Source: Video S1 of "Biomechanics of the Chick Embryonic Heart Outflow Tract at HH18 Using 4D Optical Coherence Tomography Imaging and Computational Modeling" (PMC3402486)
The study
The authors combine optical coherence tomography (OCT) of living, normal chick embryos at stage HH18 (about 3 days of incubation), blood pressure measurements and flow modelling to estimate stresses and strains in the heart outflow tract (OFT), the tube joining the primitive ventricle to the arterial system.

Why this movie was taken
It shows the raw wall motion of the representative untreated embryo. There is no stain; grey level is OCT signal. The wall has an outer myocardium (M), a cardiac jelly layer (CJ) and a thin endocardium around the lumen (L); the endocardium cannot be told apart from the blood. The lower-left panel (F) is a longitudinal section; cyan dashed lines in the first frame appear to mark the five section planes. Panels A to E are cross-sections at planes fixed in space, presumably 1 to 5, proximal (ventricle side) to distal. The yellow circle is not explained. Image quality falls with depth, mainly at planes 4 and 5. Volumes were reconstructed over one cardiac cycle (about 0.37 s in the flow model of this embryo); movie frame interval is not stated. Scale bar 200 µm.

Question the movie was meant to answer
How do the wall layers and lumen move during the heartbeat, and how does this compare between positions along the OFT?

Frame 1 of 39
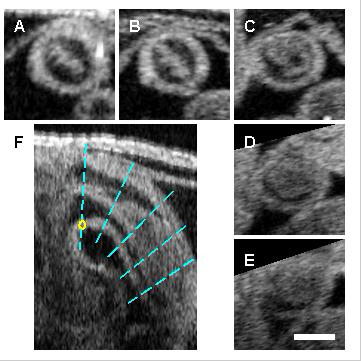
The outflow tract of this HH18 heart is a valveless muscular tube carrying blood from the primitive ventricle to the arterial system. Its myocardium contracts around a soft, hydrated cardiac jelly, which in turn surrounds a thin endocardium and the blood. In hearts of this age, ventricular ejection distends the tract, then a contraction sweeps distally. The squeezed jelly bulges inward and helps close the lumen, limiting backflow before true valves form [PMC4827265]. The movie asks how these layers share that work along the tube.

Here the tract is in different states along its length. At the two proximal planes (A, B), the endocardium and blood form a narrow oblique band between two thick, weakly scattering pads of jelly inside a bright myocardial ring, so the lumen is slit-like and nearly closed. C looks intermediate: blood still occupies much of the ring, but a dark jelly pad already indents the lumen from one side. At D, blood fills a broad, rounded lumen and the jelly is only a thin dark rim. E is too deep to judge well. The longitudinal section agrees: the blood column widens distally.

This pattern probably represents late ejection, with the ventricular end already narrowed while the distal tract still holds blood. However, thicker proximal jelly could contribute, and one frame cannot show the direction of travel.

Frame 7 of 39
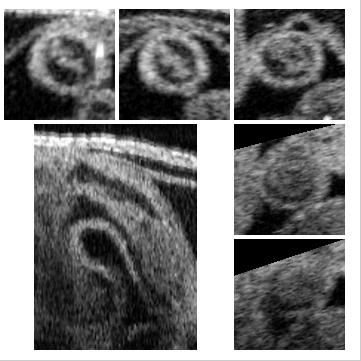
The narrowing of the middle tract deepens while the ventricular end stays nearly shut, but only a little of the beat has passed. The labelled opening images are held, so just two imaging steps separate this view from the first, about 20 ms if the images evenly span one 0.37 s beat. At the two proximal planes the endocardium and blood remain an oblique band between thick jelly pads, and their myocardial rings hardly change. At C, the jelly pad that already indented the lumen becomes more distinct and the blood-filled space smaller and less regular, although the ring itself has barely shrunk. In the longitudinal section, the blood column is still slender proximally and widens toward D, where the lumen remains broad with a thin rim.

This supports the late-ejection reading and suggests that the narrowing is moving distally, as expected if myocardial contraction follows slow conduction. The jelly is probably being redistributed rather than compressed: as the wall tightens or blood pressure falls, it thickens locally and occupies space blood is leaving. Active shortening and passive recoil cannot be separated here. E is too indistinct to judge.

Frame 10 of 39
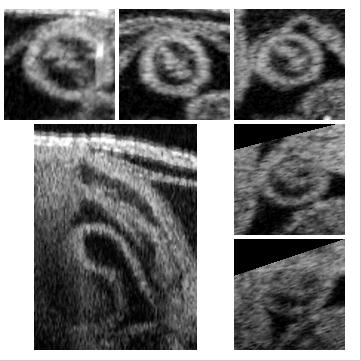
The narrowing has now travelled distally, closing the middle of the tract and taking the next segment most of the way. At C, the blood-filled lumen shrinks to an oblique, slit-like band between jelly pads, inside a smaller and more distinct myocardial ring. D, still broad at the start of the interval, changes most: the area inside its outline falls by about a sixth and a dark jelly crescent builds up along one side, leaving a small lumen. A fainter jelly crescent also sharpens at E, although depth hides how far it closes. In the longitudinal section, the slender blood column and its flanking jelly extend further downstream. This order, C before D, fits a slowly conducted contraction better than a fixed difference in jelly thickness. The ring at C also looks thicker, as expected if its muscle cells are shortening around the circumference; a stretched wall recoiling passively would thicken too, so this does not decide between them.

At A, the myocardial ring widens by roughly a tenth while B stays narrow and nearly closed. Proximal muscle is probably relaxing, but without clear refilling: A's lumen is still an irregular band beside thick jelly. Because the plane is fixed, a wider portion near the ventricle may instead have slid into it.

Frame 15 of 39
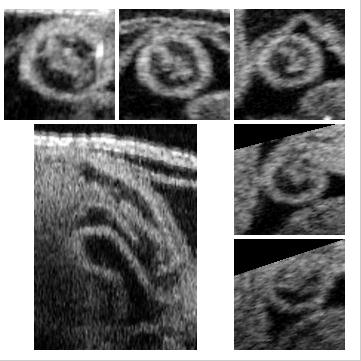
The contraction now holds the distal tract while the ventricular end begins to reopen. At D, the blood-filled lumen shrinks to a small remnant near one wall, with jelly thickening into a broad crescent inside the myocardium. The fainter crescent at E deepens over nearly the same frames within a recognisable myocardial ring, so no lag between D and E can be resolved, and depth leaves E's degree of closure uncertain. B and C stay narrow, probably acting together as the barrier to backflow now that D and E are emptying.

At A, the endocardium and blood occupy a larger, branched area between shrinking jelly pads, and B's ring widens slightly with its lumen still an irregular band. The proximal blood column in the longitudinal section also broadens. This supports the earlier suggestion of proximal relaxation and adds the first sign of refilling, although sliding of the tract through the fixed planes may contribute. Muscle relaxation probably lets ventricular blood spread the jelly outward again; whether the ventricle is already ejecting cannot be told.

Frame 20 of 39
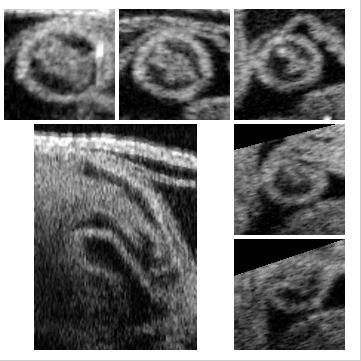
The proximal tract is now filling with blood, and expansion follows the same proximal-to-distal order as the contraction did. At A, the branched, clumpy lumen becomes a broad, evenly scattering blood pool, and the jelly is pressed into crescents at its margins. B follows: its myocardial ring widens and thins, while blood replaces much of the oblique, pad-bounded band. Thinning as circumference grows fits relaxed muscle being stretched by filling. Because the proximal blood column in the longitudinal section also broadens, sliding through the fixed planes is unlikely to explain it all.

C's ring widens slightly, but its lumen remains a narrow band between jelly pads, so its muscle is probably only starting to relax. D's remnant lumen becomes harder to distinguish from jelly, and E stays narrow, though depth limits both. The blood column therefore tapers distally, and the closed segment has probably shifted toward the arterial end. Ventricular ejection probably drives this filling, but the ventricle's contraction is not shown directly.

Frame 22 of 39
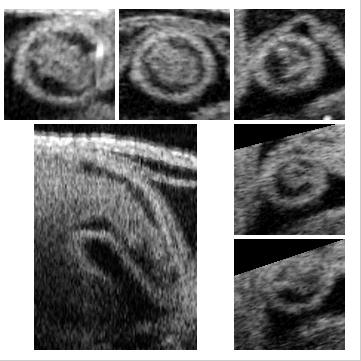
The filling front has moved past B, and the middle of the tract is beginning to yield. B's endocardium and blood, previously irregular and hemmed in by jelly pads, now form a round, broad lumen, with the jelly spread into a thin, nearly even rim inside a wider myocardial ring. Because hydrated jelly is nearly incompressible, it probably thins mainly by stretching around the growing circumference. A, already blood-filled, expands more slowly than B and keeps its jelly in crescents.

C's ring also widens, but its lumen is still an irregular band beside thick jelly, so relaxation or rising pressure has probably loosened the wall before blood has pushed the pads aside. At D, a brighter core, probably blood, emerges above a sharper jelly crescent, and E's crescent is clearer too, though depth or sliding could contribute. The longitudinal blood column broadens further downstream. With C, D and E still narrow, the closed stretch is now confined to the distal half of the visible tract, so the arterial end probably keeps the seal while the ventricular end fills.

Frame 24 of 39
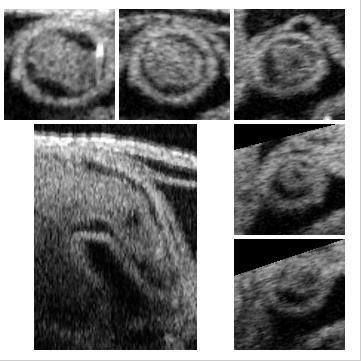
Blood has now opened the middle of the tract, so the filling front has passed C. Over this interval C's narrow, irregular band becomes a broad lumen that nearly fills a wider, thinner myocardial ring. The jelly pads are spread into a rim that stays thickest on one side. C's ring loosened before its lumen opened, which fits relaxing muscle first easing the wall and blood pressure then pushing the pads apart. Upstream, filling is not finished: B's ring, though its lumen is already round, encloses almost a fifth more area within these two frames, stretching its jelly rim thinner, while A's grows by less than a tenth. The proximal wall therefore keeps yielding as the front moves on, as expected if blood enters faster than the still-narrow distal tract can pass it.

A dark patch has also appeared inside the blood column just past the bend, with weaker dark spots within the lumens of C and D. Fast flow along the OCT beam can wash out the signal, so this is probably accelerating ejected blood rather than jelly, though a jelly fold cannot be excluded. If so, the distal tract is already carrying flow, despite D's still-small lumen and jelly crescent. E changes little that can be trusted at its depth.

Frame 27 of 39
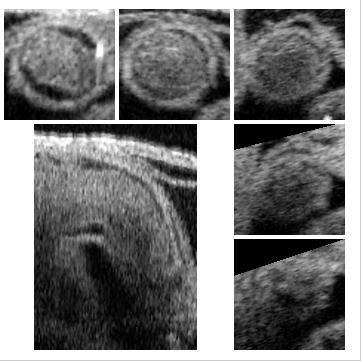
Ejection has now distended the distal tract, so most of its visible length is open together. D changes most: its small lumen and jelly crescent give way to a broad, blood-filled interior inside a wider myocardial ring, shortly after C opened. C's ring also widens and its remaining jelly pad can no longer be made out, while B expands until its jelly is only a trace. A changes little except that its lower jelly crescent thins, so the ventricular end is probably near its limit.

The dark spot past the bend spreads into a broad dim zone along the inner curvature, and the lumens of C and D darken with it. This favours signal washout by fast blood over a jelly fold, although thicker blood overhead also weakens the signal. The same dimming can hide jelly, so its apparent loss at C and D probably overstates true thinning. E's crescent blurs, perhaps because it is opening or moving fast, but its state is unclear.

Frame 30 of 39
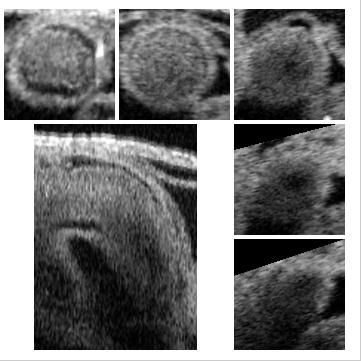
Ejection has now opened the most distal plane, so the whole visible tract is an open conduit at once. At E, the small, irregular interior seen earlier gives way within a frame or two to a broad, dim lumen bounded by a clear wall on one side, which suggests that its earlier blurring was the start of opening. B and C widen a little further, with almost no jelly distinguishable. Dark cores persist in C and D, and the dim zone lengthens along the distal limb, consistent with rapid flow, although depth adds to it.

The tract also slides lengthwise: the inner-curvature bend and the jelly strip under the outer wall both shift toward the ventricle. The contracting ventricle probably pulls on its outlet, so the fixed planes now sample slightly different tissue. That limits A: its lower wall sits slightly higher and its jelly forms a more even rim, which could be early narrowing or merely this sliding.

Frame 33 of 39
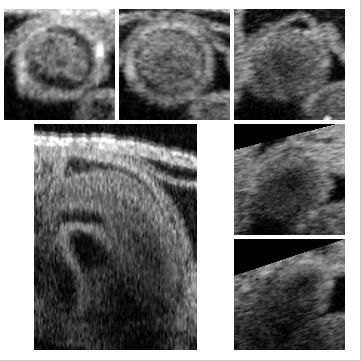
The next contraction has begun at the ventricular end while the distal tract is still distended. A's myocardial ring narrows and its lumen shrinks more, so the jelly thickens into an uneven rim with an irregular inner border. B follows: its ring becomes smaller, rounder and thicker, and a thin jelly rim reappears around a lumen that is still wide. A thicker ring around a smaller circumference fits actively shortening muscle, although falling ventricular pressure may also let the wall recoil. The longitudinal section shows both jelly layers deepening and the proximal blood column narrowing between them, so A's earlier change was probably real narrowing, not just sliding.

C and D stay broad, with little jelly visible, so the contraction has not clearly passed B. C's dark core fades somewhat while D's persists; flow in C may be slowing, but washout is no measure of speed. E remains uncertain. The proximal jelly is bulging inward but is still far from closing the lumen.

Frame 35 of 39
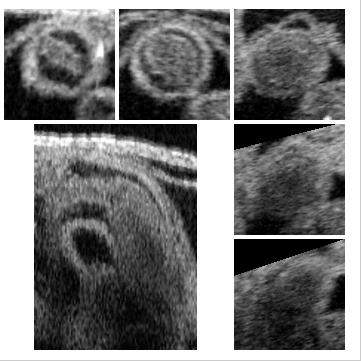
The contraction is now closing the ventricular end and has moved into the middle of the tract. A's myocardial ring tightens, and its uneven jelly rim gathers into two opposed pads that confine the blood to an oblique band, with the same slant as at the start of the movie but still wider. This return toward the same shape suggests that the jelly is unevenly distributed around the tube, so a modest shortening of the muscle can narrow the lumen toward a slit.

B follows: its ring shrinks and sharpens, and jelly thickens into an uneven rim around a still-wide lumen. C's outline becomes slightly smaller and rounder, probably its first clear narrowing, while D remains open. In the longitudinal section, the jelly on both curvatures thickens and the proximal blood column narrows.

The bend also shifts back distally, perhaps as the ventricle's pull eases, so sliding may add to these changes. The dark cores in C and D soften, consistent with slowing ejection but not proof of it. E stays uncertain.

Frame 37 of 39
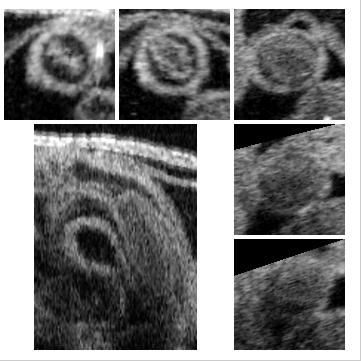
The contraction now squeezes B into a slit-like shape and reaches C, while the distal tract stays open. At A, the myocardial ring tightens further and the remaining lumen breaks into a thin, branched band between the jelly pads, probably because the endocardium folds as the pads meet. B's ring shrinks and thickens within two frames, and its even rim of jelly gathers into opposed crescents around an oblique oval lumen. B thus repeats A's sequence slightly later, supporting the idea that uneven jelly sets the direction of closure.

C's ring becomes smaller, rounder and sharper, with a faint jelly rim, confirming that its narrowing has begun, although its lumen is still broad. In the longitudinal section, jelly deepens on both curvatures and the blood column narrows toward the bend. The outer wall also draws away from the overlying membrane, as expected for a shrinking tube. C's dark core evens out, consistent with slowing flow. D's outline tightens slightly, which may be early recoil or sliding; E remains unclear.

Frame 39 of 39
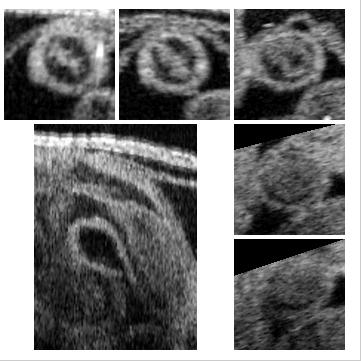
The contraction is now closing B and clearly squeezing C, returning the tract to roughly its state at the start of the movie. B's jelly crescents grow into two thick pads, leaving the endocardium and blood as an oblique band inside a compact myocardial ring. C's ring shrinks and sharpens, and its faint jelly rim thickens into uneven dark pockets that indent the lumen, the step B passed through just before. A stays almost closed as a branched remnant, probably holding back reflux while its neighbours empty.

D becomes rounder with a thin dark rim, probably returning jelly, so its earlier slight tightening was more likely real narrowing than sliding alone. In the longitudinal section, jelly deepens on both curvatures and its inner strip reaches past the bend, while the distal blood brightens, consistent with slowing flow. A crescent reappears at E, but its depth leaves closure unproven. The movie thus spans about one beat: filling and closure both travel distally, with the jelly repeatedly thinned and gathered.

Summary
The HH18 outflow tract acts as a valveless conduit that closes itself on each beat. Its myocardium shortens around soft cardiac jelly, which gathers into pads that fold the endocardium and narrow the lumen. Ejected blood later stretches the relaxed wall and spreads the jelly thin. The movie covers about one beat, because the last image leads straight back into the first. Frames 1–3 and 4–6 are held images, leaving 35 distinct ones; if these evenly span 0.37 s, each step lasts roughly 10.6 ms, a spacing that is my assumption.

A and B start slit-like, C is already partly narrowed and D still holds blood. Closure then moves outward, reducing C to a slit by frame 10 (about 0.05 s) and D to a remnant by frames 11–13 (0.06–0.08 s), as A begins to widen. Blood fills A by frame 20 (0.16 s), B by 22, C by 24 and D by 27 (0.23 s). E appears open by frame 28 (0.24 s), making the tract one continuous conduit. A narrows again by frame 33 (0.30 s), B becomes slit-like by 37–39 and C follows, completing the beat. C to E stay narrow while A refills, and A narrows again while they are open, so the seal seems to be handed along the tube.

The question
The movie largely answers this for A to D. The ring narrows and the jelly thickens inward as the lumen becomes a slit or small remnant; on expansion, the ring widens and the jelly thins. The area inside the outer wall roughly doubles at B and grows about 1.8-fold at C. The same cycle runs later at more distal planes: closure is seen in frames 33–39 and, from the preceding contraction, in frames 1–13; opening in frames 8–28. A and B show it clearly, C well, and D with less certainty. E's jelly crescent deepens almost together with D's and disappears a frame or two after it, but depth obscures full closure. Planes fixed in space, lengthwise sliding and blood-signal washout limit comparisons of jelly thickness. The movie does not separate active shortening from recoil or show backflow.

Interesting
1. The proximal tract opens slowly and closes quickly; further out the balance tips. Most of A's opening takes about 11 steps and its closing 4, whereas C takes about 5 and 11. Halfway changes reach D about 6 steps (60 ms) after A on opening and 10 steps (100 ms) on closing. Judged by ring area alone the A-to-D lags are similar, because A widens before it fills, but from B to D opening is still faster. Other HH18 embryos show expansion time falling and contraction time rising distally [PMC4827265]. Pressure may drive opening while conduction paces closure; simultaneous calcium imaging, pressure recording and OCT could test this. Confidence is moderate.

2. A and B narrow to a similarly oblique slit at both ends of the movie (frames 1 and 39). Uneven jelly may set the closure direction and prefigure the outflow cushions; in the younger ventricular tube, paired jelly thickenings accompany slit-shaped closure [PMC6463132]. The repeat is clear, but the cause here is a guess. Mapping jelly in 3D, then digesting hyaluronan locally, should alter the slit if this is right.

3. Jelly never disappears proximally. In the longitudinal section the strips on both the inner curvature of the bend and the outer wall thin to roughly half near full distension (frames 28–30), then thicken again. Jelly may spread around the circumference, or also move lengthwise. Confidence is moderate, because the bend slides. Tracking tissue markers and measuring jelly volume along the tube would distinguish these.

